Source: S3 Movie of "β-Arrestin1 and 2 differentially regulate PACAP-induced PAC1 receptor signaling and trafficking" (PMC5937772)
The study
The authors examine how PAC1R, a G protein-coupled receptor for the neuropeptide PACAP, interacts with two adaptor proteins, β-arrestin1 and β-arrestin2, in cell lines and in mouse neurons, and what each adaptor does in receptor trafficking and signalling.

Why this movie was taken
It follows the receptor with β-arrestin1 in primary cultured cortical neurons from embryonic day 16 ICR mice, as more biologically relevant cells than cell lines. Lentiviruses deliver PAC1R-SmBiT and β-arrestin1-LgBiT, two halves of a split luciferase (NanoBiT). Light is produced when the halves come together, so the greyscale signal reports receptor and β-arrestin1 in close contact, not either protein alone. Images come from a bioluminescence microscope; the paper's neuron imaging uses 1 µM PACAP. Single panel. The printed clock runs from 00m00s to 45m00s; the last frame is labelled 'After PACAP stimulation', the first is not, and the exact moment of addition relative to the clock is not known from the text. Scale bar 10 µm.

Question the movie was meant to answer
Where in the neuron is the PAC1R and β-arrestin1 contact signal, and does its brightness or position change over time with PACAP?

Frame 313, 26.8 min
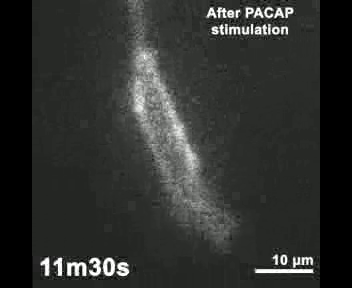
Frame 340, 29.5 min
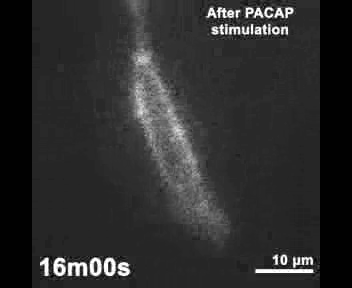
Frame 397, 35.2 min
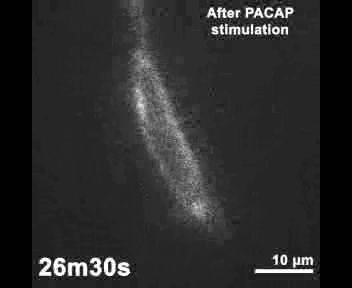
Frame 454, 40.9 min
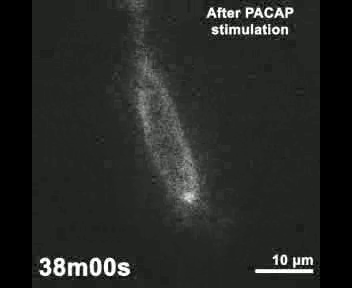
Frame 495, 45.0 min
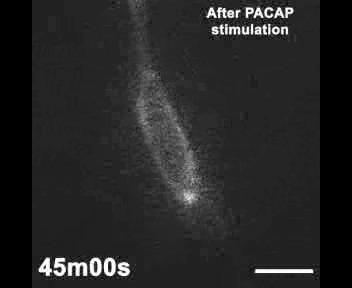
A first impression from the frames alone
One far-end focus of PAC1R–β-arrestin1 contact appears abruptly and strengthens while the rest of the cell loses contact. Seen: no distinct spot at 19m30s. A compact one is present by 21m30s, persists at 26m30s, is the brightest feature by about 32m and remains at 45m00s. Earlier notes put its gain at about 40% after 26m30s, while whole-cell light falls. It is about 2 µm wide and creeps toward mid-cell before stopping. Established: stable GPCR–arrestin complexes can gather in coated membrane or endosomes, and cell rears can concentrate cortex and endocytosis. Inference: a late, spatially restricted pool of long-lived complexes forms at a retracting pole, either by local recruitment and trapping or because receptor-bearing membrane folds there. Whole-cell substrate loss or display scaling cannot by themselves make one place brighter. The background predicts no single late polar focus.

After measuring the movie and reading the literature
A late bright spot at a retracting neuron end
In the one neuron filmed, a 2 µm bright spot of receptor–arrestin contact forms at one end about 20 minutes into the recording, as that end pulls in, and roughly doubles in brightness while the rest of the cell dims; gathering of membrane may explain much of it, but some added light at that end is not excluded.

Two tests that would settle the cause, a membrane marker in the same cell and a vehicle-treated control, cannot be run on these files, and the one that could be run came out mixed.

Light here marks places where the PACAP receptor PAC1R touches β-arrestin1. In the one β-arrestin1 neuron filmed, the reader's late spot is real. Light at the site is flat until about 20 minutes on the printed clock, rises over two or three images, and steps most between 20m30s and 21m00s, while the flanks and other pole hardly change. The spot then grows for 15 minutes, from about 70 to 160 units, narrows to 2 µm and moves 2.3 µm toward mid-cell, while whole-cell light falls 39%. Saturation or display scaling cannot do this.

What the note only guessed is seen: that end is retracting. Its edge retreats about 6 µm, and the tail beyond the spot loses light as the spot appears. The simplest cause is gathering of membrane that still carries complexes. I first thought the distal light was conserved. Tested with several cuts, it is flat only beyond 24 µm; beyond 20 µm its share rises from 26 to 32%, and at onset that part gains 14% with the rest of the cell flat. Gathering is therefore not the whole account: added complexes, or a change in focus or height as the end rounds up, may contribute.

Other movies give one repeat in three. In the HeLa cell with β-arrestin1, corner spots brighten as the interior dims, but only one of four ends keeps its total light, and one brightens with almost no pull-in. The β-arrestin2 HeLa cell makes no such spot. A β-arrestin2 neurite retracts with none, so retraction alone is not enough. With one cell per condition, neither isoform specificity nor dependence on PACAP can be claimed. Nor is loss of contact elsewhere shown, since fading substrate would look the same.

The paper pictures the spot in Fig 3E and the HeLa corner spots in Fig 2A, but its text says only that the complex remained around the plasma membrane. In monocytes, a GPCR measured against a membrane dye was even, and apparent enrichment came from extra membrane. In migrating neurons, rear bulbs resolve by contraction and coated structures were never seen at the rear. Left as new are the timing, growth and coincidence with retraction. I put gathering at 50%, local recruitment or trapping at 25%, and focus or height at 18%.

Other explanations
(1) Local recruitment or trapping, clustering in coated membrane or endosomes at the pole, about 25%. For: 14% distal gain at onset with proximal light flat, later share gain, the left HeLa end gaining with little retraction, and a retracting β-arrestin2 neurite without a spot. Against: onset tied to tail loss; no endocytic marker; 2 µm is far larger than one coated pit (established knowledge). (2) Focus or cell-height change as the end rounds up, about 18%. For: the whole distal end, not just the spot, brightens at onset; the spot sharpens; edge slope rises from 0.085 to 0.11. Against: flanks and opposite pole do not jump, and the gain continues for 15 min. (3) Slower loss of complexes at the surface than in cytoplasm, so surface-rich corners stand out as the rest dims: a contributor, supported by Fig 2E, but it cannot alone raise absolute light; about 5% as sole cause. (4) Display scaling, saturation, compression or substrate loss as sole cause, about 2%. Substrate loss may still explain the general dimming, so 'loses contact' is not shown. PACAP-independent retraction is compatible with all of these and untested.

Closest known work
Nearest: PMC5937772 (source, opened): same cell and spot in Fig 3E, with persistent surface PAC1R–β-arrestin1; left as new are only the timing, growth and coincidence with retraction. PMC2855346 (opened): in THP-1 cells α2A-adrenoceptor normalised to the membrane dye DiD stays even, and apparent regional excess is ascribed to extra ruffled membrane. Same: apparent polar GPCR enrichment reduced to membrane amount. Differs: leading edge, monocyte, no arrestin contact. PMC3062553 (opened): rear membrane bulbs in migrating SVZ neurons resolve quickly, presumably by myosin II contraction; clathrin structures were never seen at the rear. Same: rear retraction in young neurons. Differs: no GPCR, no PACAP. PMC11615292 and PMC9681205: search openings only, not opened. Searches for polar or retraction-linked GPCR–arrestin foci gave no closer match.

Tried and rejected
My first claim that local light is conserved was tested with several cuts and an end-following window and did not hold in general: only the 24 µm cut is flat. The claim that the HeLa cell repeats conserved tip light holds for 1 of 4 ends. Automatic HeLa tip tracking hit the edges of its window and was uninformative; soma width was noisy. Saturation, display scaling and a cell-wide jump at onset were rejected as sole causes. Rejected: that the spot is unique to this neuron (S1), that dimming alone makes such spots (S2), and that retraction alone does (S4 neurite). The S4 end windows were placed by eye and the cells shift, so they are weak evidence. 'First frame 361' lies between the first rise (about 359) and the main step (363).

